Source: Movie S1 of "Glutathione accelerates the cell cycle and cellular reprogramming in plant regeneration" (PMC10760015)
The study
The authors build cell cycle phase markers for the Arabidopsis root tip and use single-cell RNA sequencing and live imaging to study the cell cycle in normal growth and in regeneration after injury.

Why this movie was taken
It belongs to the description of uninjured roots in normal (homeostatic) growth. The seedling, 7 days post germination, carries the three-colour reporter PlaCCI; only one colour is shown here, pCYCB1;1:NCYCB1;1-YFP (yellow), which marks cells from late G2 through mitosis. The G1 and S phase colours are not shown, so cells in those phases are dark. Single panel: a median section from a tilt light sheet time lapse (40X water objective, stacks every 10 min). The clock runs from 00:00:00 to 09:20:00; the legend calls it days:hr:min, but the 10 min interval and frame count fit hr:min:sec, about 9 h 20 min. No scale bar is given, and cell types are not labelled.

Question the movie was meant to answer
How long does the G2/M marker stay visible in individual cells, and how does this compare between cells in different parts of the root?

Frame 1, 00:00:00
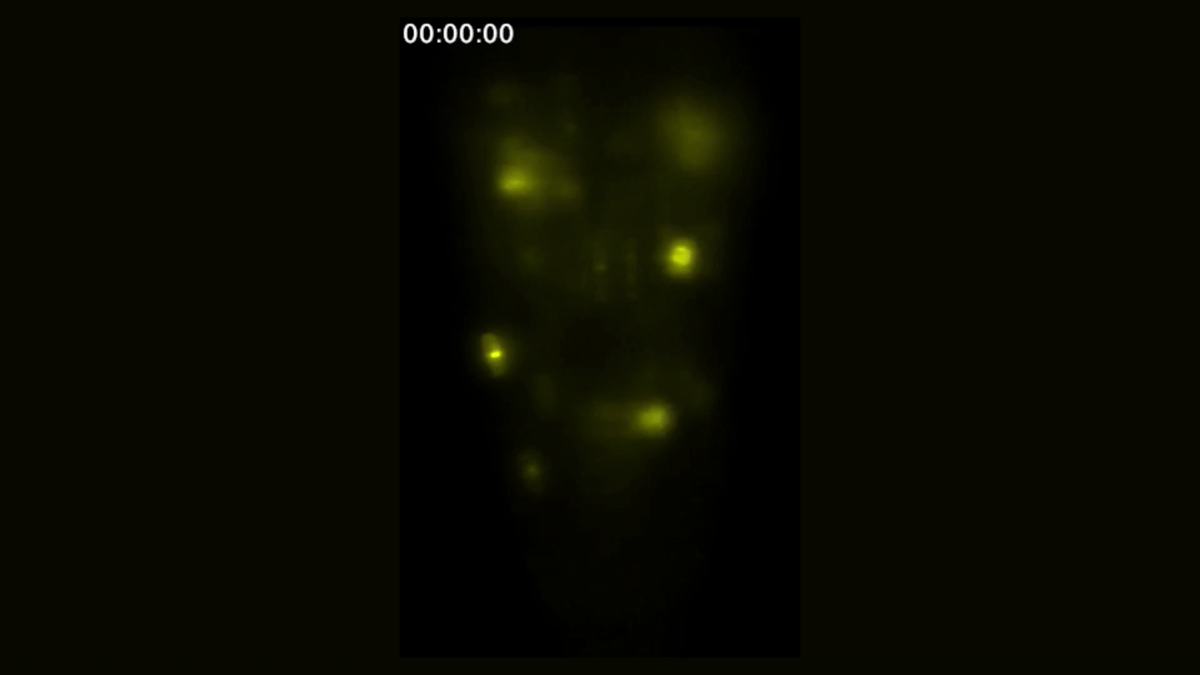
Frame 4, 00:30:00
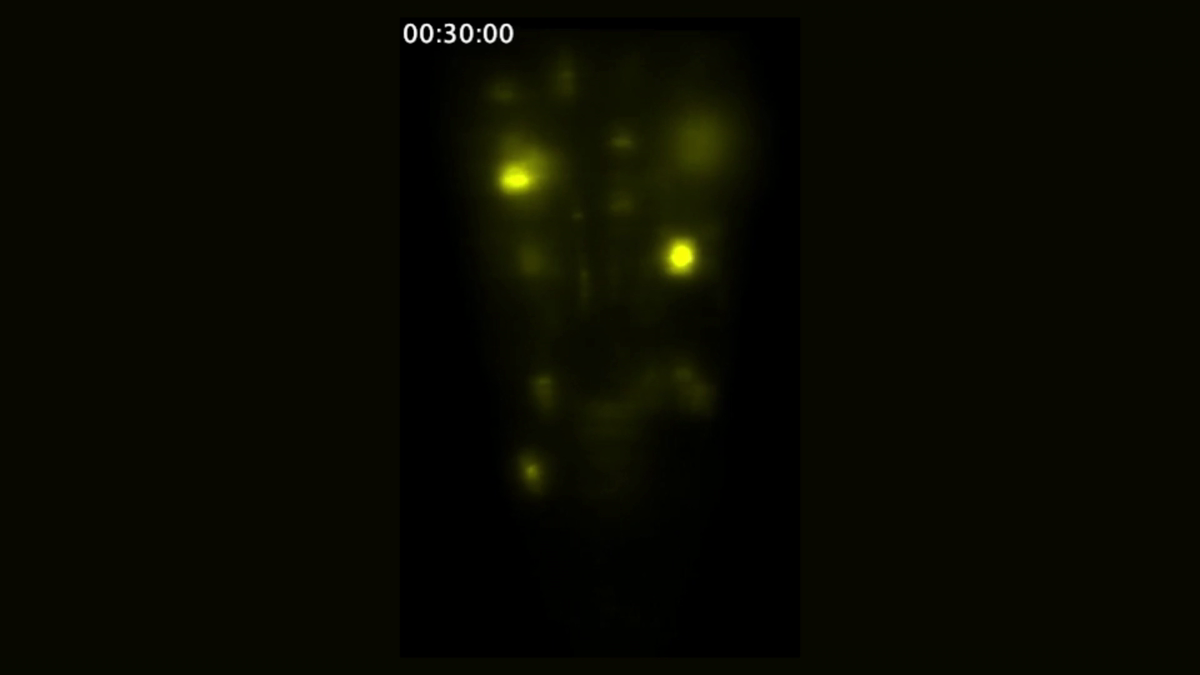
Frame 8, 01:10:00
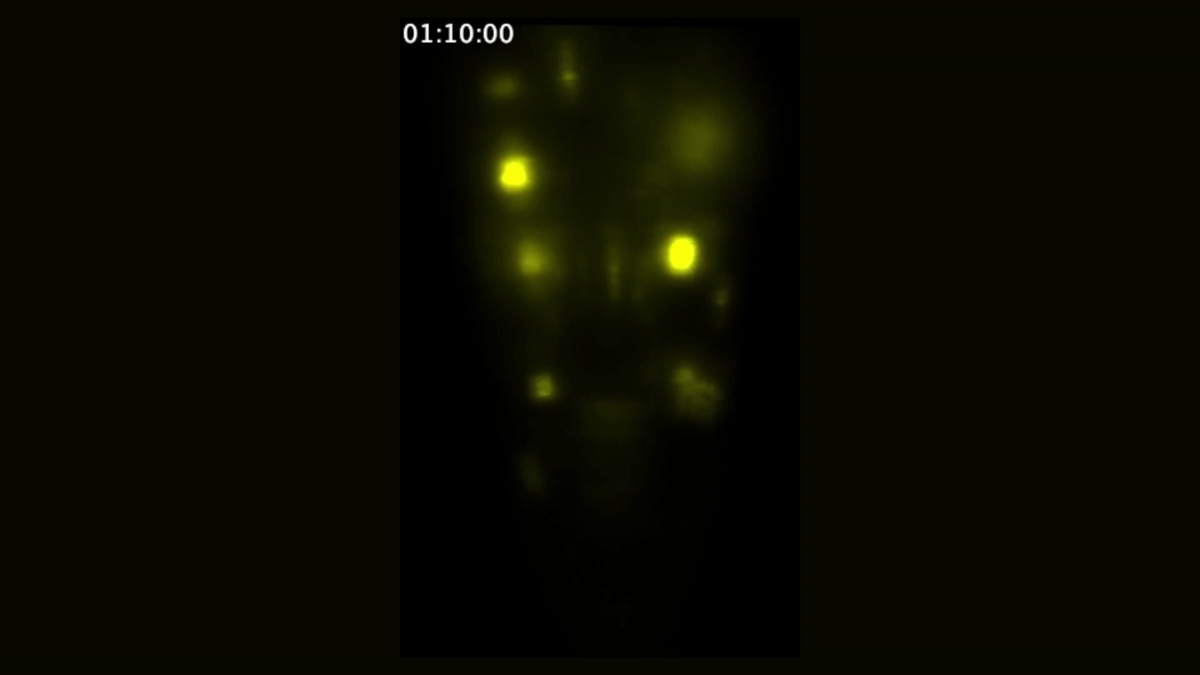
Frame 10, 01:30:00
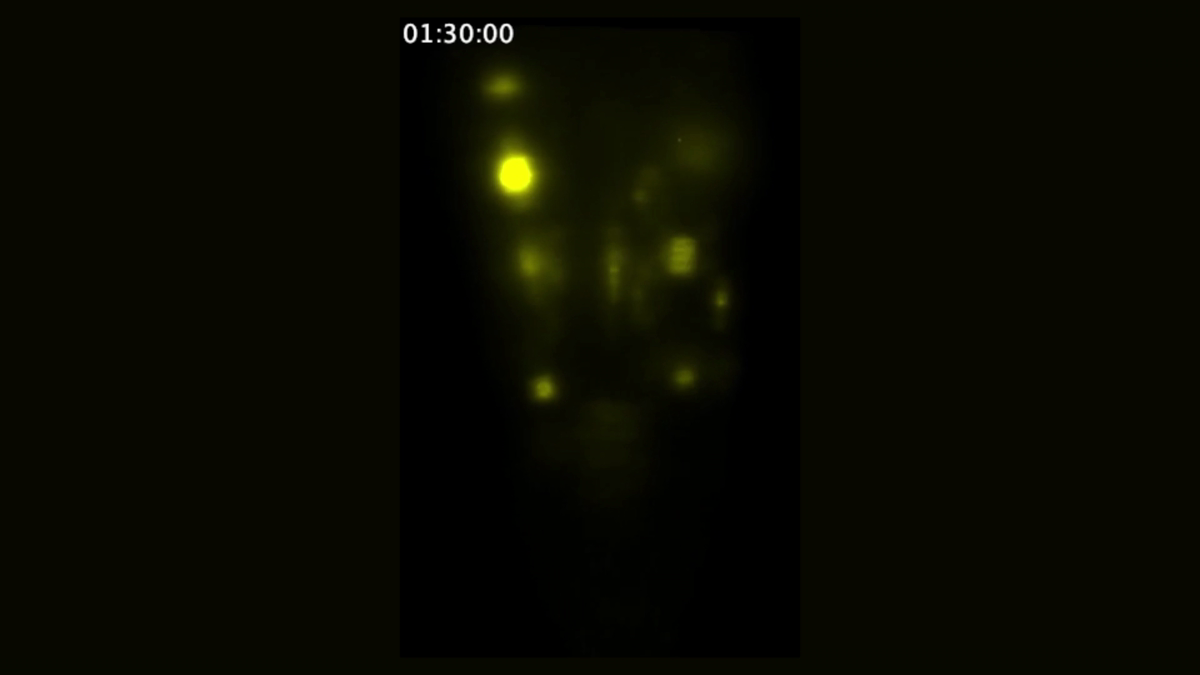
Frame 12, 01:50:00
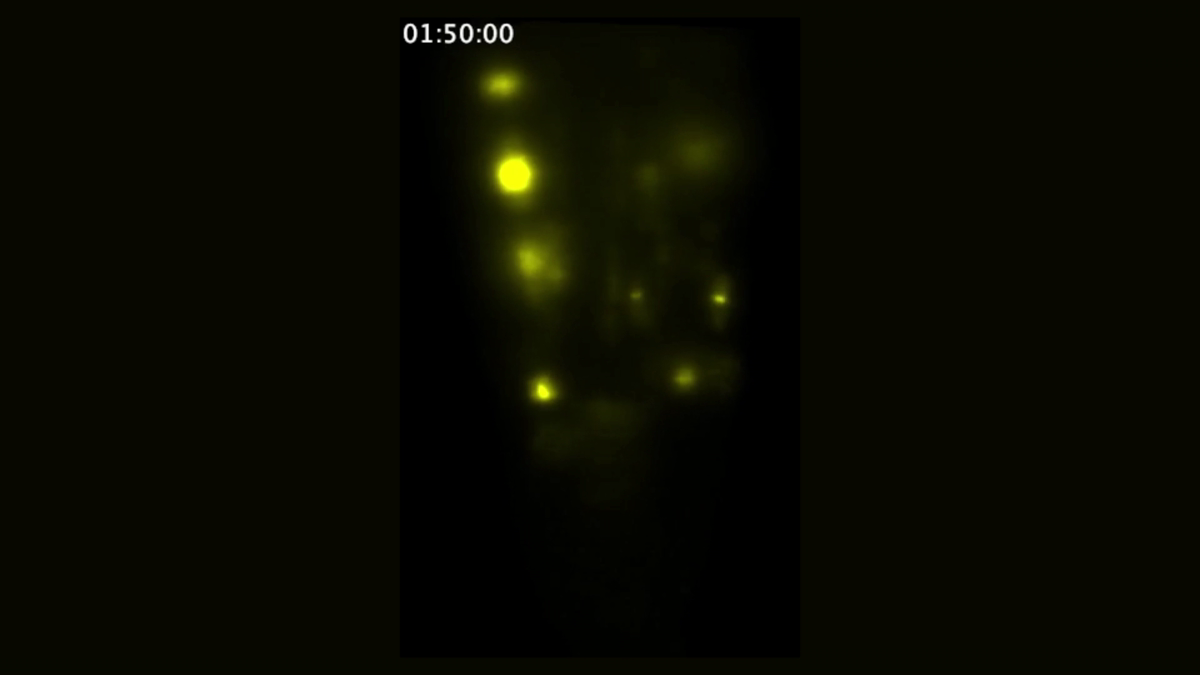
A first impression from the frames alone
Marker duration follows broad flank versus narrow file better than distance from the tip. Seen: broad flank cells kept NCYCB1;1-YFP for about 80-160 min (mid-flank cell about 00:30-03:10, near-tip flank cell about 00:30-02:50). Most narrow-file cells were visible for 20-60 min. Near-tip cells span both ranges, and adjacent cells differ. Inference: late G2 length may be set by cell type or cell size rather than by position along the root. Faint onset in narrow cells and overlap between groups limit this.

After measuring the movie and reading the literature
Some flank root cells linger longer before dividing
In this one growing root tip, most of the few measurable cells on the flanks showed the pre-division marker longer than a typical cell in the centre, with wide overlap, and the source paper already plots such a difference between cell types.

The first reader saw that broad flank cells keep the late G2 to mitosis marker longer than narrow central and outer-edge cells, and that distance from the tip explains this less well. The difference is there in this root, more weakly than it looks, and the paper already reports it.

What speaks against it comes first. The result depends on where the flank is said to begin: a border at 0.4 of the half-width erases it (60 against 50 minutes, p=0.66), while 0.45 to 0.6 keep it. Radial position treated as continuous predicts nothing (rho 0.04), just as axial position does not (rho -0.07). Without the two cells the reader named, which are the two longest on the flank, p is 0.054. Only 1 of 7 flank cells outlasts the longest central one.

What remains: timed from a quarter of its own peak, 6 of 7 flank cells last an hour or more, against 8 of 24 central and 1 of 5 outer-edge cells; the medians are 70, 40 and 40 minutes. The difference holds when labels are permuted only among cells at a similar distance from the tip (p=0.015) or in the same half of the movie (p=0.006), and without my hand exclusions. The raw contrast is inflated: brightness correlates at 0.70 with the fixed-threshold window, and dimming two flank ramps cuts them from 130 to 70 and 80 minutes.

No other movie replicates it. S2b is the same root, S2a cannot be scored, S3 is ablated and the unablated panel of S4 lasts 31 minutes.

Duration and position are seen; tissue, size and cause are not. My best explanation, a difference between cell types, leans on the authors, who assigned tissues to 36 cells in two time lapses and found epidermis and cortex about twice as long as stele and lateral root cap (Fig 2E-F). Their asterisks cover epidermis only. My outer-edge cells, short like the centre, would fit root cap, by inference. Whole cell cycles show the same radial order in an earlier study.

The reader's other idea, cell size, stays open. Spot width correlates with the window even among central cells (rho 0.43), but width mixes size, blur and clipping, and one model predicts the reverse within a population. What is added here is small: in this root, visibility overstates the gap and a smaller one survives scaling to each cell's peak. No new biology is claimed.

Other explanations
1. Detection artefact: brighter flank cells cross a fixed threshold earlier. For: rho 0.70; scaling two flank ramps to a peak of 60 cuts 130 min to 70 and 80. Against: a third only falls from 190 to 150, and normalised windows still differ. As sole cause about 20%; as a large part of the visible contrast, likely.

2. Chance or selection in a small sample. For: cutoff dependence, two influential cells, several tests, hand exclusion not blind. Against: no-exclusion and stratified tests agree. About 15% for the within-movie difference.

3. Cell size rather than type. For: spot width v 25% window rho 0.45 over 39 events, and 0.43 (p=0.035) within 24 central cells; 0.49 (p=0.27) within 7 flank cells. Against: width mixes size, defocus and clipping. Untested as a cause; overlaps with 1 and with cell type.

4. Distance from tip alone. Against: rho -0.07 and the axial-band permutation. A modest axial effect is not excluded; alone, about 5%.

5. Light or focus change during the movie. Against: frame v window rho -0.17 (p=0.29); flank > central in both halves (4 v 10 and 3 v 14 cells), time-stratified p=0.006 (0.04 with four time bins). About 5%.

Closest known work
PMC10760015 (source, opened): nearest. Same marker, movie and direction. Differs: named tissues, visibility-based windows. Left as new: only a brightness-normalised check and a weak axial null in one root.

PMC6446972 (week-long imaging, opened): whole cycle times rise from stele (median 15.80 h) through endodermis (20.80) and cortex (23.00) to epidermis (24.35). Same radial order; whole cycle, not G2/M; there position also mattered.

PMC10653611 (size control model, opened): larger cells pass S/G2/M sooner within a population, opposite to 'bigger means longer'; a model, not tissue data.

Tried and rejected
S2b as a replicate: same root. S2a scoring: field jumps, diffuse yellow. S4a: 31 min only; my first version wrongly called all of S4 ablated. Fixed-threshold windows: brightness-driven and partly cut by frame 1. A radial gradient: none (rho 0.04). Border at 0.4: no difference. Spot width as cell size: confounded. Halo of the clipped cells: onset before frame 1. Tracks 16-19, 22, 27, 28, 54, 55 dropped by hand, not blind; keeping those that pass the other filters does not change the result.

